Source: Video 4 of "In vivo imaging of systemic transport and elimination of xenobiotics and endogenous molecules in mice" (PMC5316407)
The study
The authors set up two-photon imaging of the intact liver, kidney and intestine in living, anaesthetised mice, using reporter mice, dyes and labelled antibodies to view tissue structure, follow fluorescent compounds and image immune cells.

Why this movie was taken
It is part of the description of liver cell types, here the resident macrophages (Kupffer cells). The mouse is a LysM x mT/mG reporter. Cells that have expressed LysM-driven Cre carry membrane eGFP (green): Kupffer cells, but also other LysM-expressing cells such as monocytes and granulocytes. Other cells carry membrane tomato (red). Blue marks nuclei, probably Hoechst, though the caption does not say so. The small yellow-orange spots are not explained. No damage or test compound is mentioned for this movie. Single panel, unprocessed recording; printed clock 0 to 17 min, 63 frames (about 16 s apart if evenly spaced). Scale bar 50 µm.

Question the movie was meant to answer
Where are the green cells in the liver tissue, and do their position or shape change over time?

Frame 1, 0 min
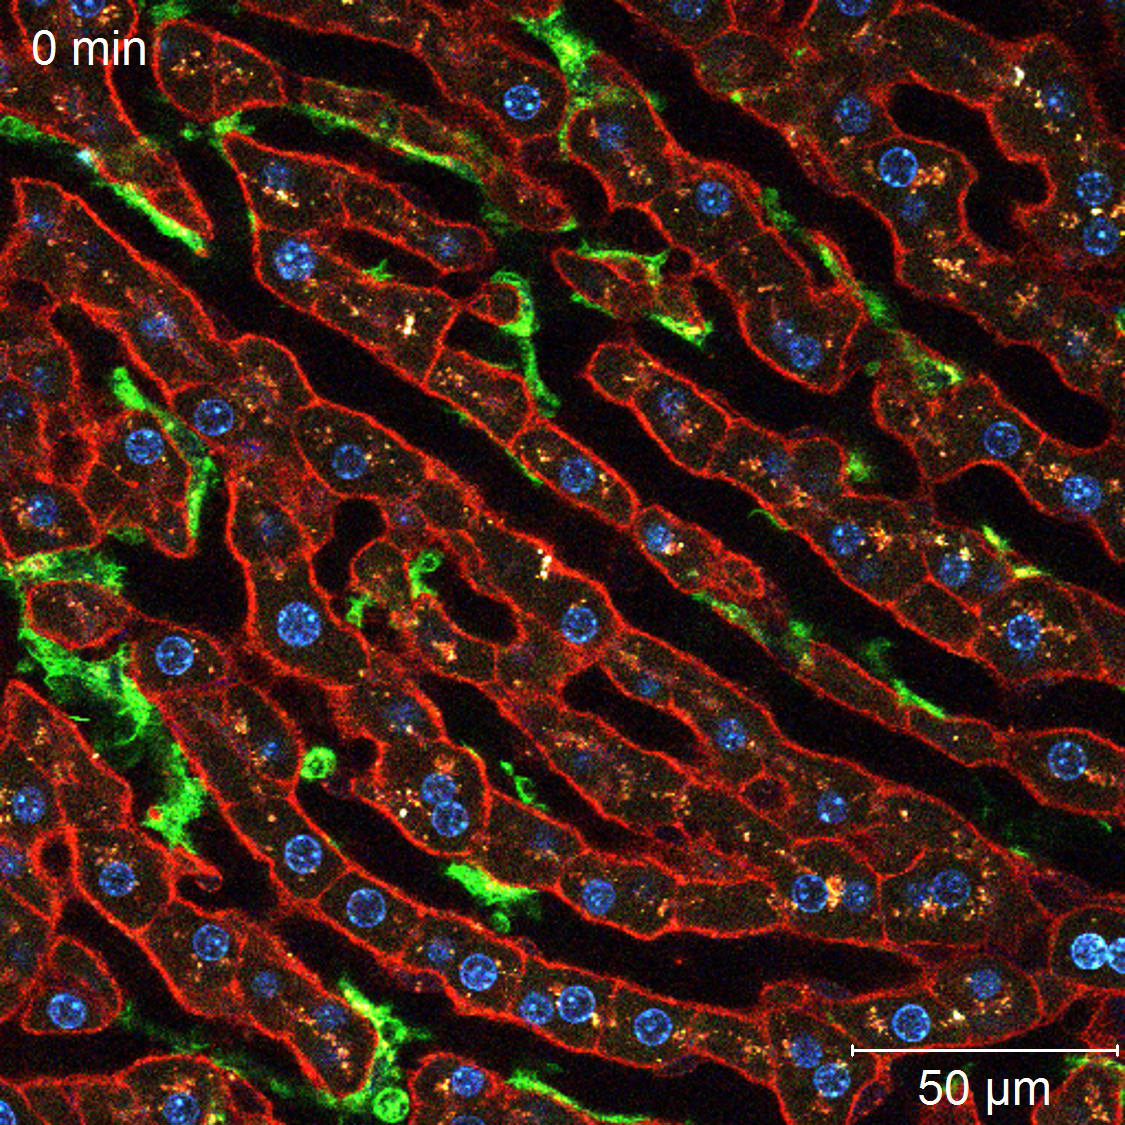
This is living liver, built from plates of hepatocytes separated by sinusoids, the wide capillaries that carry blood past them. Membrane tomato outlines the hepatocytes, several of them binucleate, as is normal in mouse liver. The sinusoids look dark because plasma is unlabelled and most blood cells carry little label or pass too fast to resolve. Small bright granules inside hepatocytes resemble the trafficking vesicles that the same authors show in another liver with this reporter, where they gather near the bile-facing membrane; some may also be autofluorescent lysosomes or lipofuscin.

Kupffer cells normally live inside the sinusoids, anchored to the endothelium, where they reach into the flow to capture particles, microbes and ageing cells. Membrane eGFP, which reports past LysM-Cre activity, fits that position here: most positive cells are flattened along sinusoid walls, extend branches or bridge the lumen. One large, ruffled eGFP-positive mass, perhaps more than one cell, stretches about 50 µm along a sinusoid beside the plates. A few compact, round cells about 7 µm across lie in or beside the sinusoids; these are more likely monocytes or granulocytes, since LysM-Cre marks those too.

The tissue looks intact, with continuous plates, open sinusoids and no obvious leukocyte cluster. The spread shapes suggest resident, adherent macrophages. The recording will test whether they stay in place, whether their processes move, and whether the round cells travel.

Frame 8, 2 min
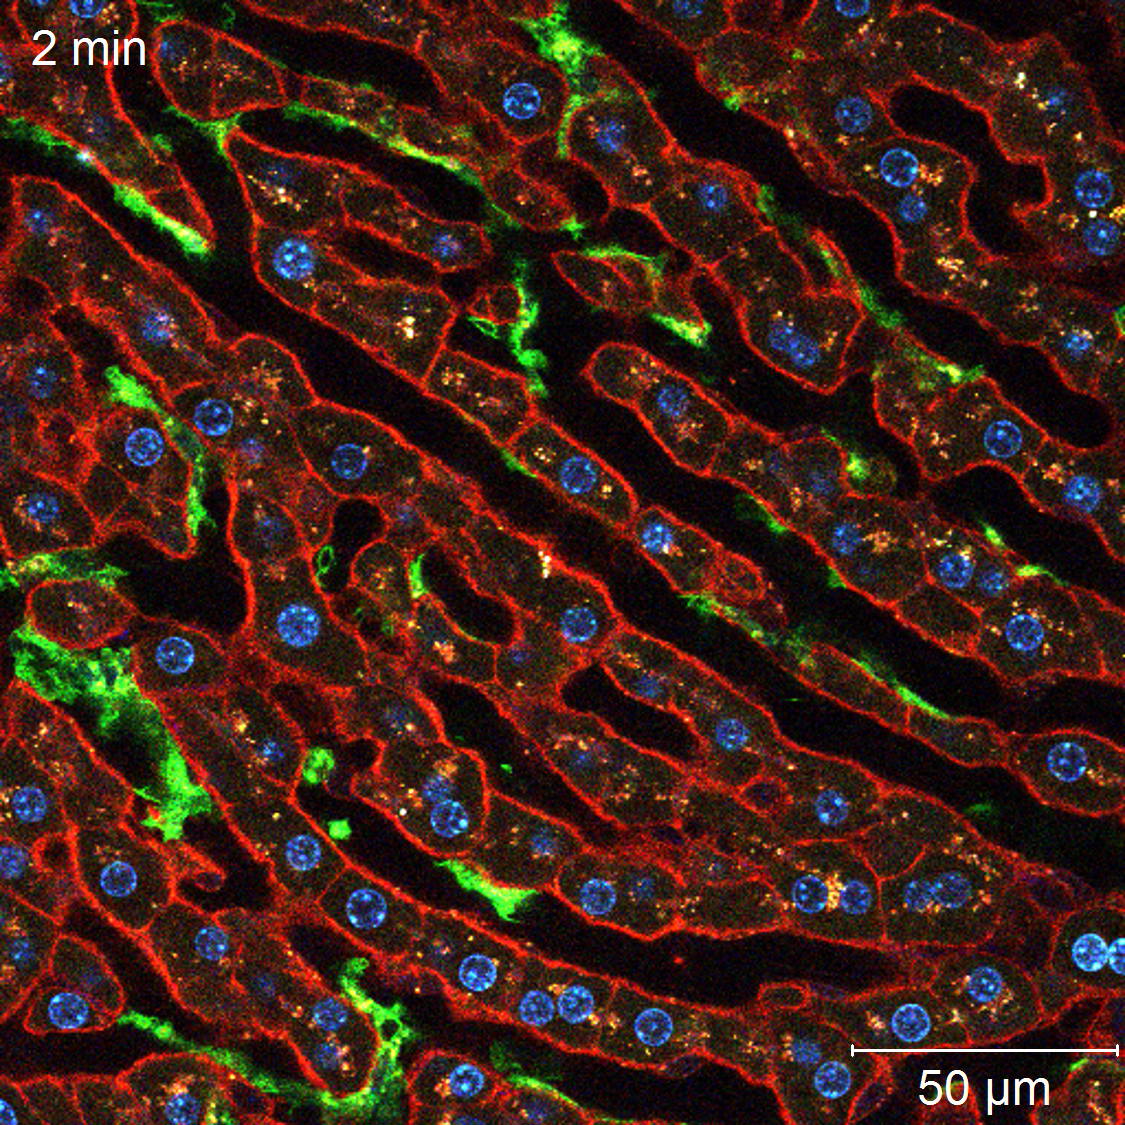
The Kupffer cells hold their positions while continually reshaping the membrane they expose to blood. The large eGFP-positive mass stays in its sinusoid, but its open middle first fills with ruffled membrane within one scan, stays filled for about a minute, then clears again, leaving a gap between its two ends crossed only by faint membrane. Branched cells elsewhere lose, gain or broaden processes within a minute or two. This speed suits actin-driven ruffling, probably sampling of passing blood, with adhesion to the wall keeping the cell bodies in place. Hepatocyte outlines and nuclei barely change, so tissue motion cannot explain most of it, although slight focus changes may hide or reveal thin processes.

The compact cells behave differently. One remains beside the plate but changes outline, while a smaller eGFP-positive body, about 4 µm across, arrives in the lumen nearby and stays for about 45 s. The round cell at the tip of a lower plate leaves view. Brief, stretched eGFP profiles in open lumens are probably leukocytes smeared by flow during scanning. This fits a mobile monocyte or granulocyte population, though eGFP alone cannot identify them.

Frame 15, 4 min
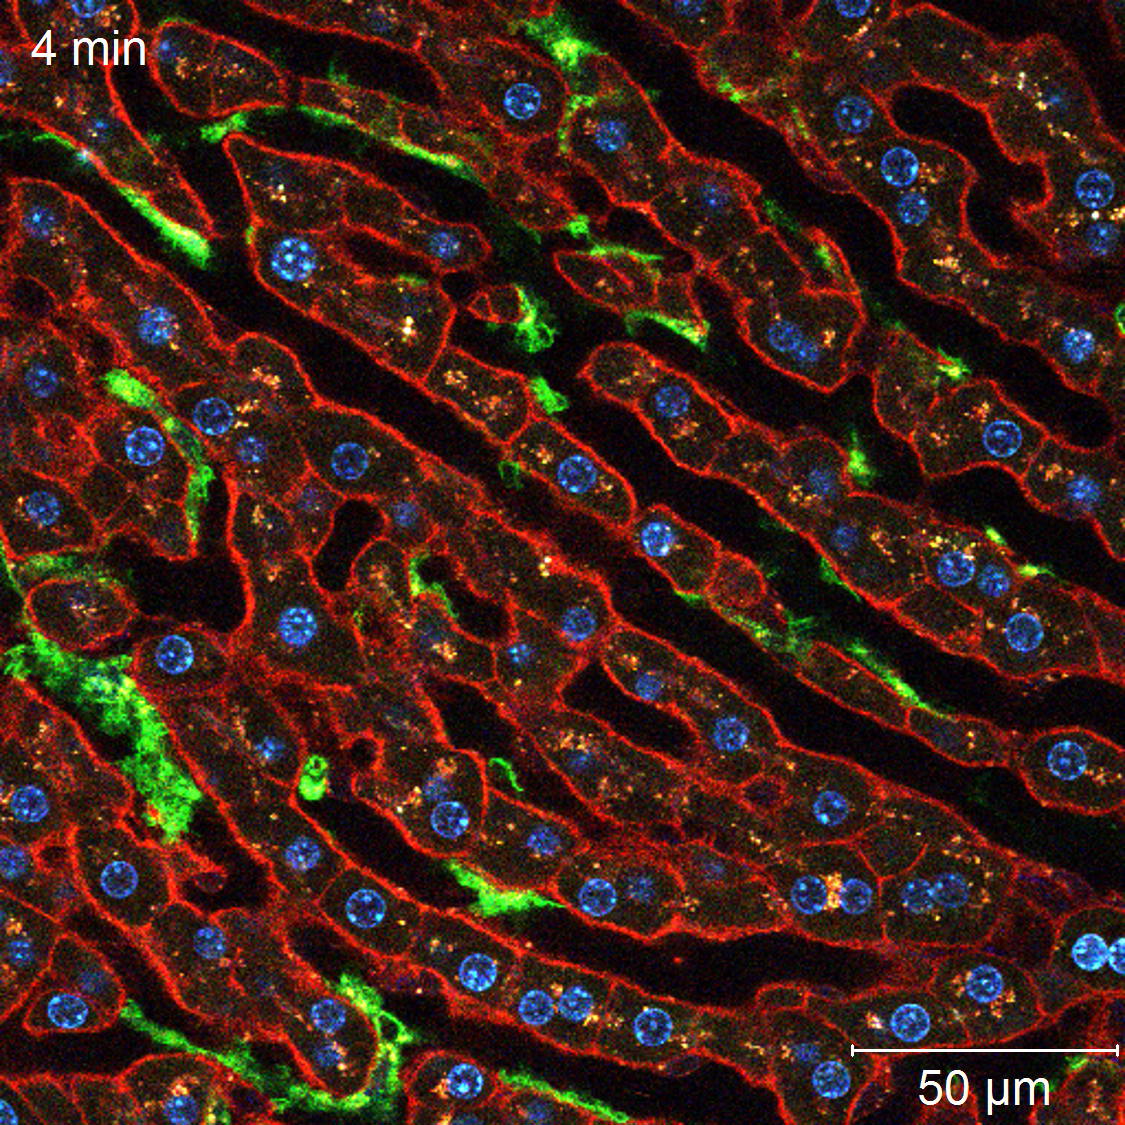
The large Kupffer-cell mass rebuilds its membrane across the sinusoid without leaving its place. The gap in its middle widens again, then thin eGFP-positive strands cross it, and within about a minute dense, ruffled membrane makes the mass continuous from end to end. Strands before sheet suggests actin-driven extension, probably enlarging the surface that meets passing blood. The strands form while neighbouring nuclei hold still; in the last scan some nuclei brighten or fade, so a small shift of the tissue plane probably adds to that final dense sheet.

Another branched cell draws its long process into a compact knot, while an eGFP-positive body about 7 µm across appears beside the nearby plate. This could be an arriving leukocyte or part of the same cell, connected out of plane. The small body in the lower lumen is gone within one or two scans, and streaked profiles again cross open lumens briefly, as expected of passing cells. The round cell beside the plate stays but lengthens from about 7 to 9 µm and shifts about 2 µm in the last scan, so it is probably adherent and perhaps crawling slowly.

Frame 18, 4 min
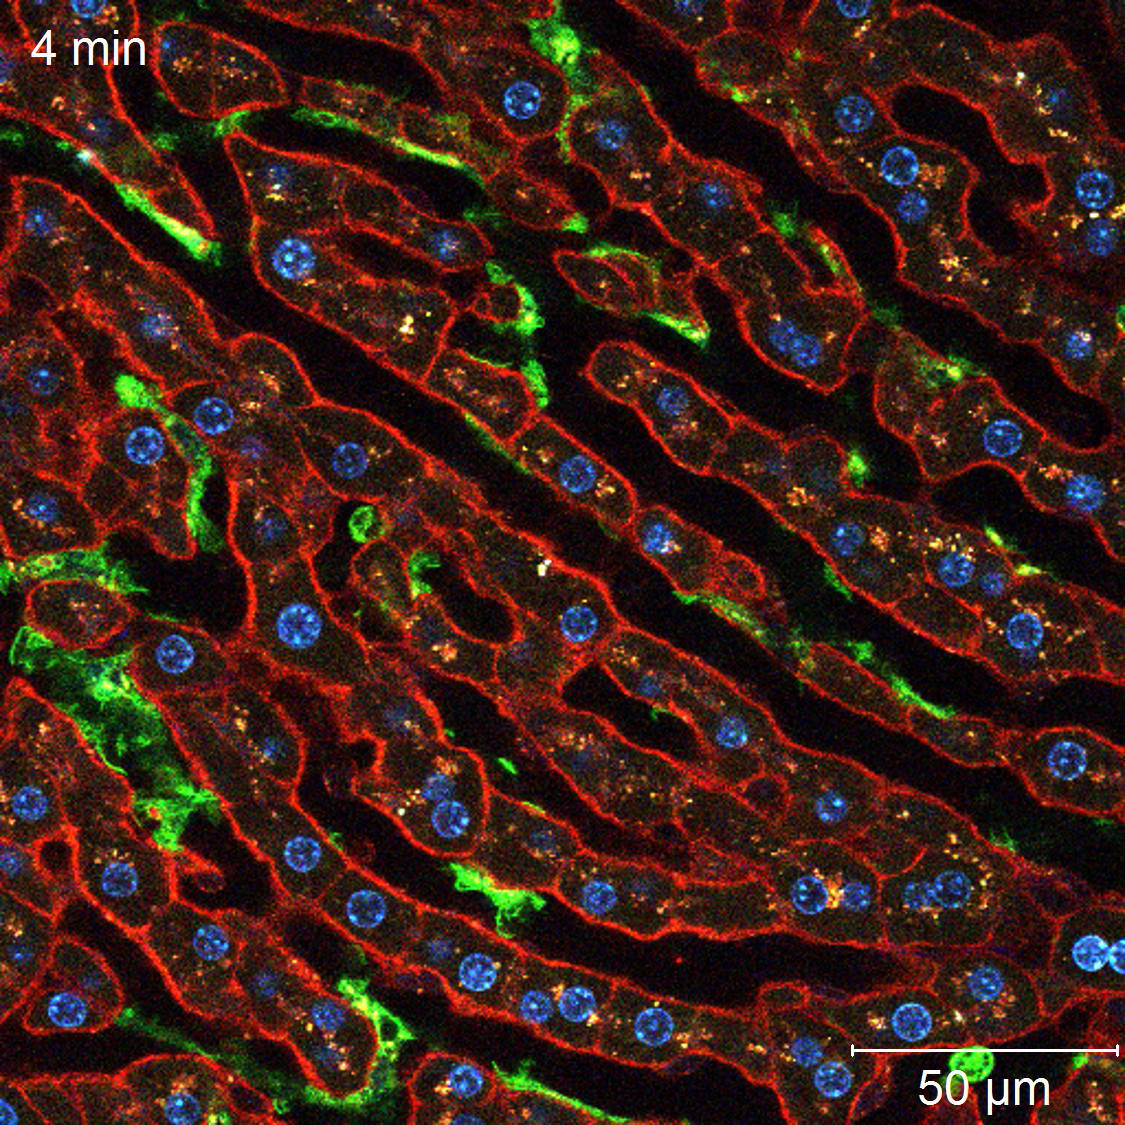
The large Kupffer cell mass opens up again while keeping its place in the sinusoid. Its dense ruffles first split slightly, then, within about half a minute, clear from the middle, leaving thin eGFP-positive membrane along the walls, a few strands across a dim interior, and denser membrane at both ends. Repeated filling and opening suggests actin-driven turnover of the surface facing the blood rather than lasting spreading or retraction. The brief focus shift of the scan before reverses at the start, which may account for part of the first thinning, but the clearing continues once the nuclei are steady.

The knotted branched cell and the body beside the nearby plate now form an almost continuous column, favouring parts of one cell over a separate leukocyte.

The compact cell I called adherent and perhaps slowly crawling disappears within one scan. The plane has returned to the level where it was visible for over three minutes, so it probably let go into the flow. Meanwhile, a round cell about 7 µm across appears in a small sinusoid and stays for two scans, and another, slightly larger, appears in a lower sinusoid. Both are leukocyte-sized; dark interior pockets could be nuclear lobes, but do not establish a granulocyte.

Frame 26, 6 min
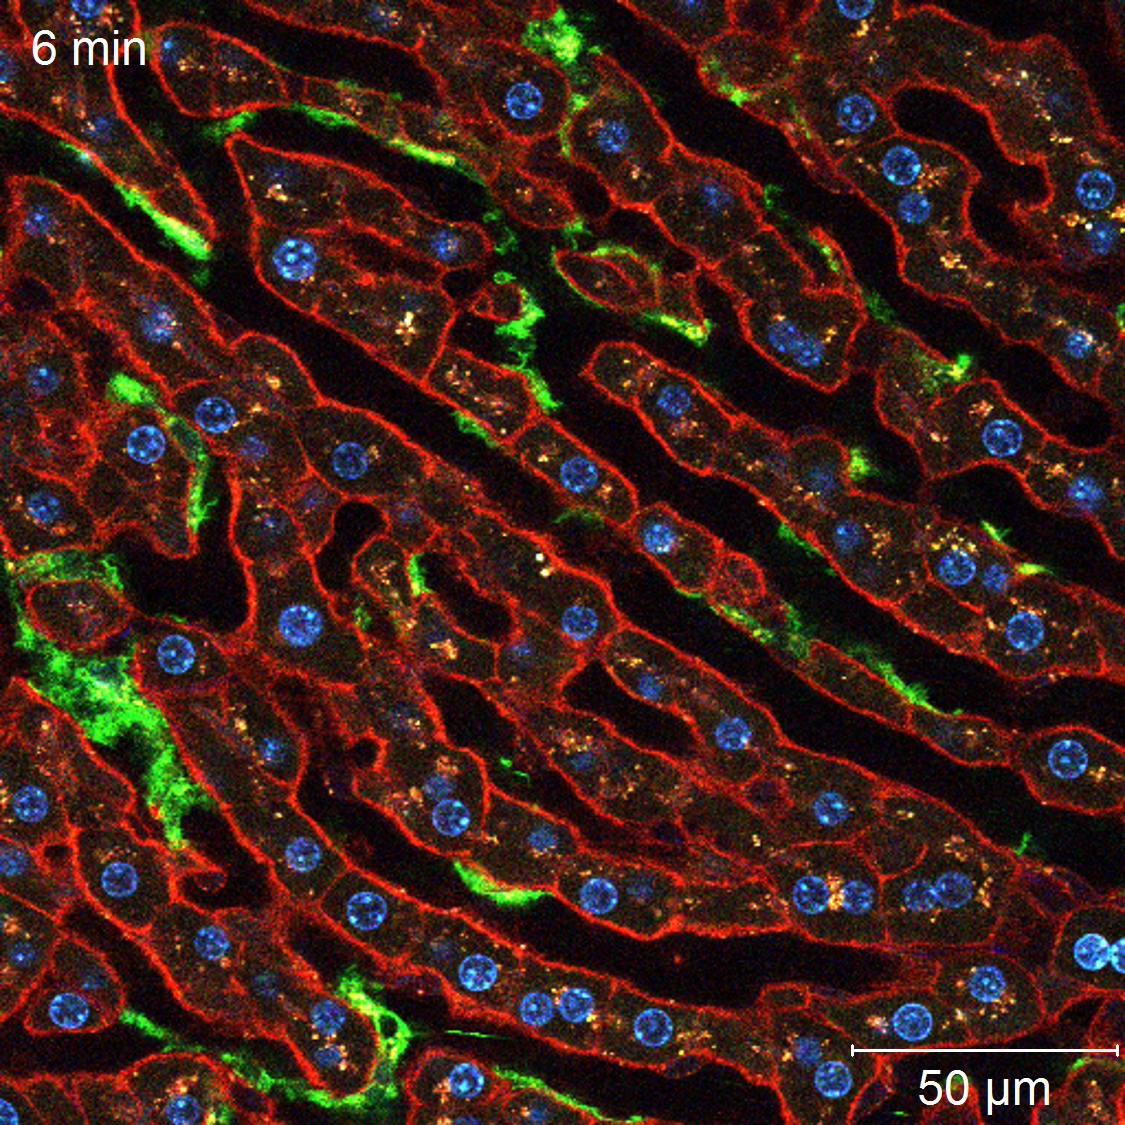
The large Kupffer cell mass completes another opening and refilling cycle without leaving its sinusoid. Its middle first clears further, with curved eGFP-positive folds projecting from the walls. Then, within about half a minute, dense ruffled membrane fills most of that gap while the lower end narrows. Folds before filling again fits actin-driven protrusion into the blood space; a slight change in the tissue plane during the filling may add to it. A tomato-positive spot stays in its lower end for over a minute; this could be captured material or a sliver of neighbouring endothelium.

The branched cell on the lower plate draws in its lumenal spikes and flattens into a smooth crescent against the wall, so it changes shape but not address.

The round cell in the small sinusoid holds its spot, within less than a micrometre, for over a minute, then vanishes within one scan, leaving an open lumen. Neighbouring nuclei do not change in that scan, so this was probably a leukocyte that arrested briefly and detached. The other round cell, in the lower sinusoid, is gone by the next scan.

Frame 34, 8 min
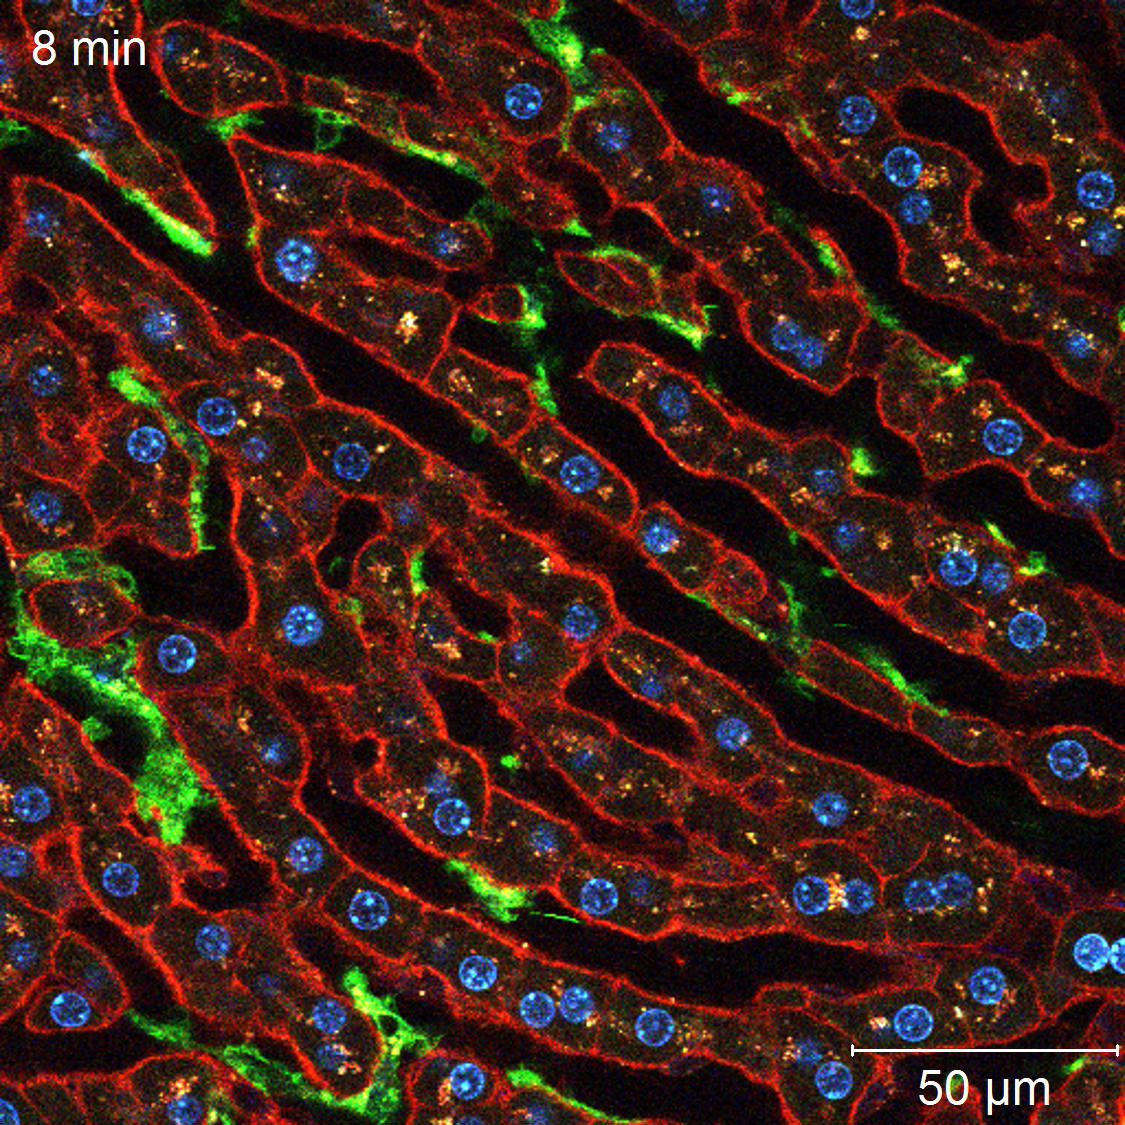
The large Kupffer cell mass now redistributes its membrane lopsidedly. Within about a minute, its middle pulls off one sinusoid wall and gathers as a dense band along the other, reopening a channel for blood. A curved strand briefly reaches back across the gap, then only a small eGFP-positive patch remains on the far wall, while the lower end broadens into a dense plug. Loss in the middle with gain at the end argues against a simple focus shift and suggests local actin remodelling. A faint nucleus in the upper part stays put, probably marking the anchored cell body.

The crescent-shaped cell on the lower plate ruffles again and pushes processes into the lumen, so its flattening was reversible.

In the sinusoid above it, a small eGFP-positive process that has kept the same spot since the start opens from a thin wisp into a hollow cup about 6 µm across, then shrinks to a compact knob, all within about two minutes. Its fixed place and changing outline suit a Kupffer cell anchored there, mostly out of plane, rather than a leukocyte; no cargo is visible in the cup. Along the upper plate, a hollow eGFP outline about 6 µm across appears beside a flattened Kupffer cell; it could be a leukocyte or a membrane loop.

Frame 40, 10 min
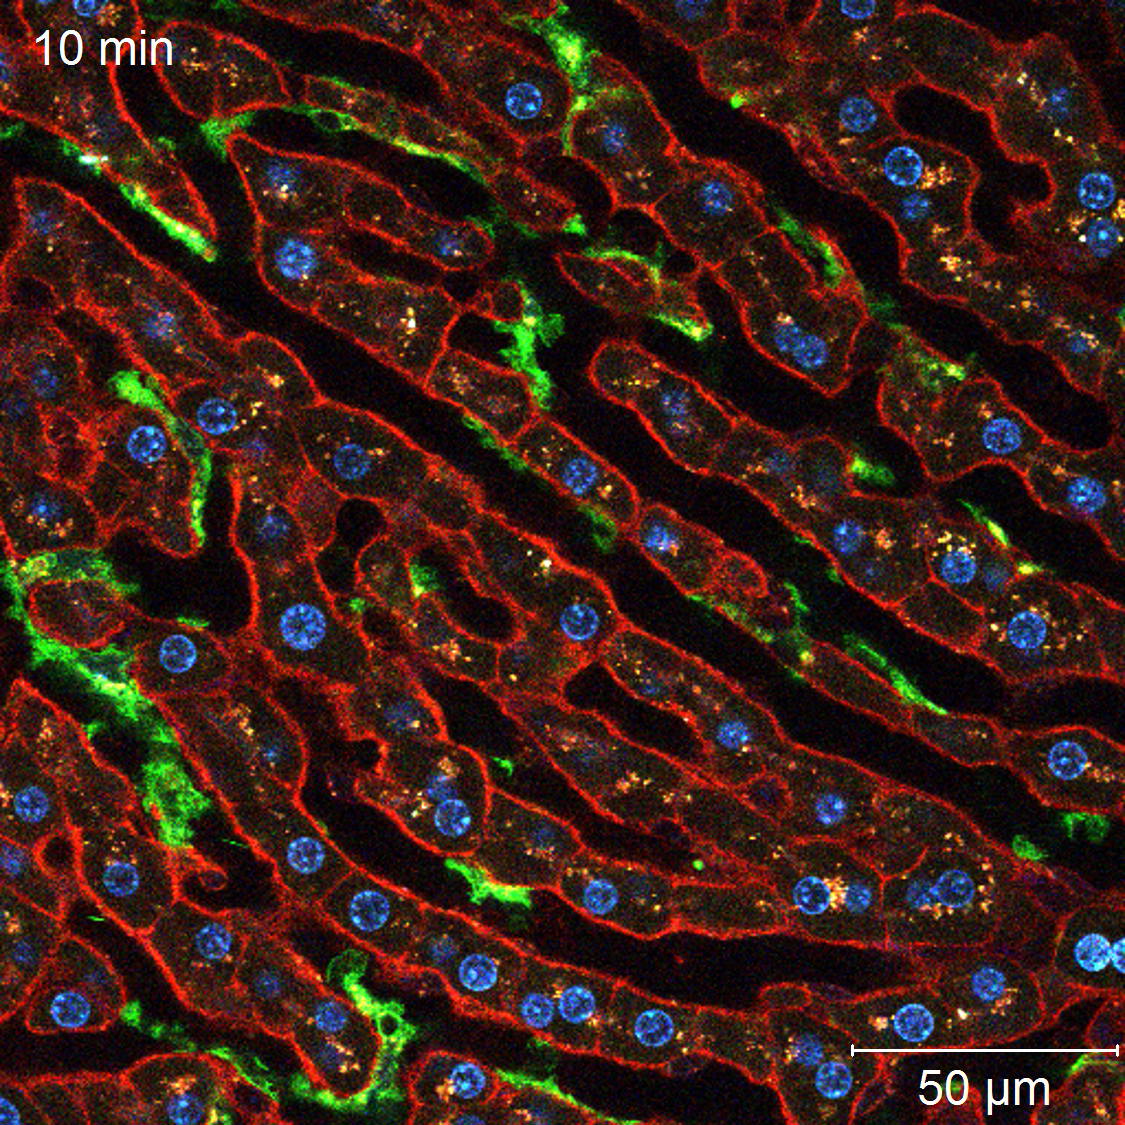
The large Kupffer cell mass keeps its lopsided arrangement. Its middle remains gathered mainly along one sinusoid wall and the channel beside it persists, though small folds reach into it. The dense lower end thins and loosens again, so the plug was another temporary redistribution.

A second Kupffer cell, near the central plates, now does the building. Its separate slender processes first curl into a cup, then thicken within about a minute into a branched column reaching into the lumen, probably by actin-driven protrusion; the column is already thick before hepatocyte nuclei change in the last scan. At the lower plate tip, a branched cell ends in a hollow membrane loop, possibly a ruffle or an engulfing cup; no cargo is visible. In that last scan several hepatocyte nuclei appear or fade, most clearly around the upper plates, so a focus shift may contribute there.

The hollow outline on the upper plate narrows into the neighbouring process, favouring a membrane loop over a leukocyte. The small lumenal process still holds its place as a knob or thin hook, as expected of an anchored cell. By contrast, a round, leukocyte-sized cell appears in an upper sinusoid for only one scan.

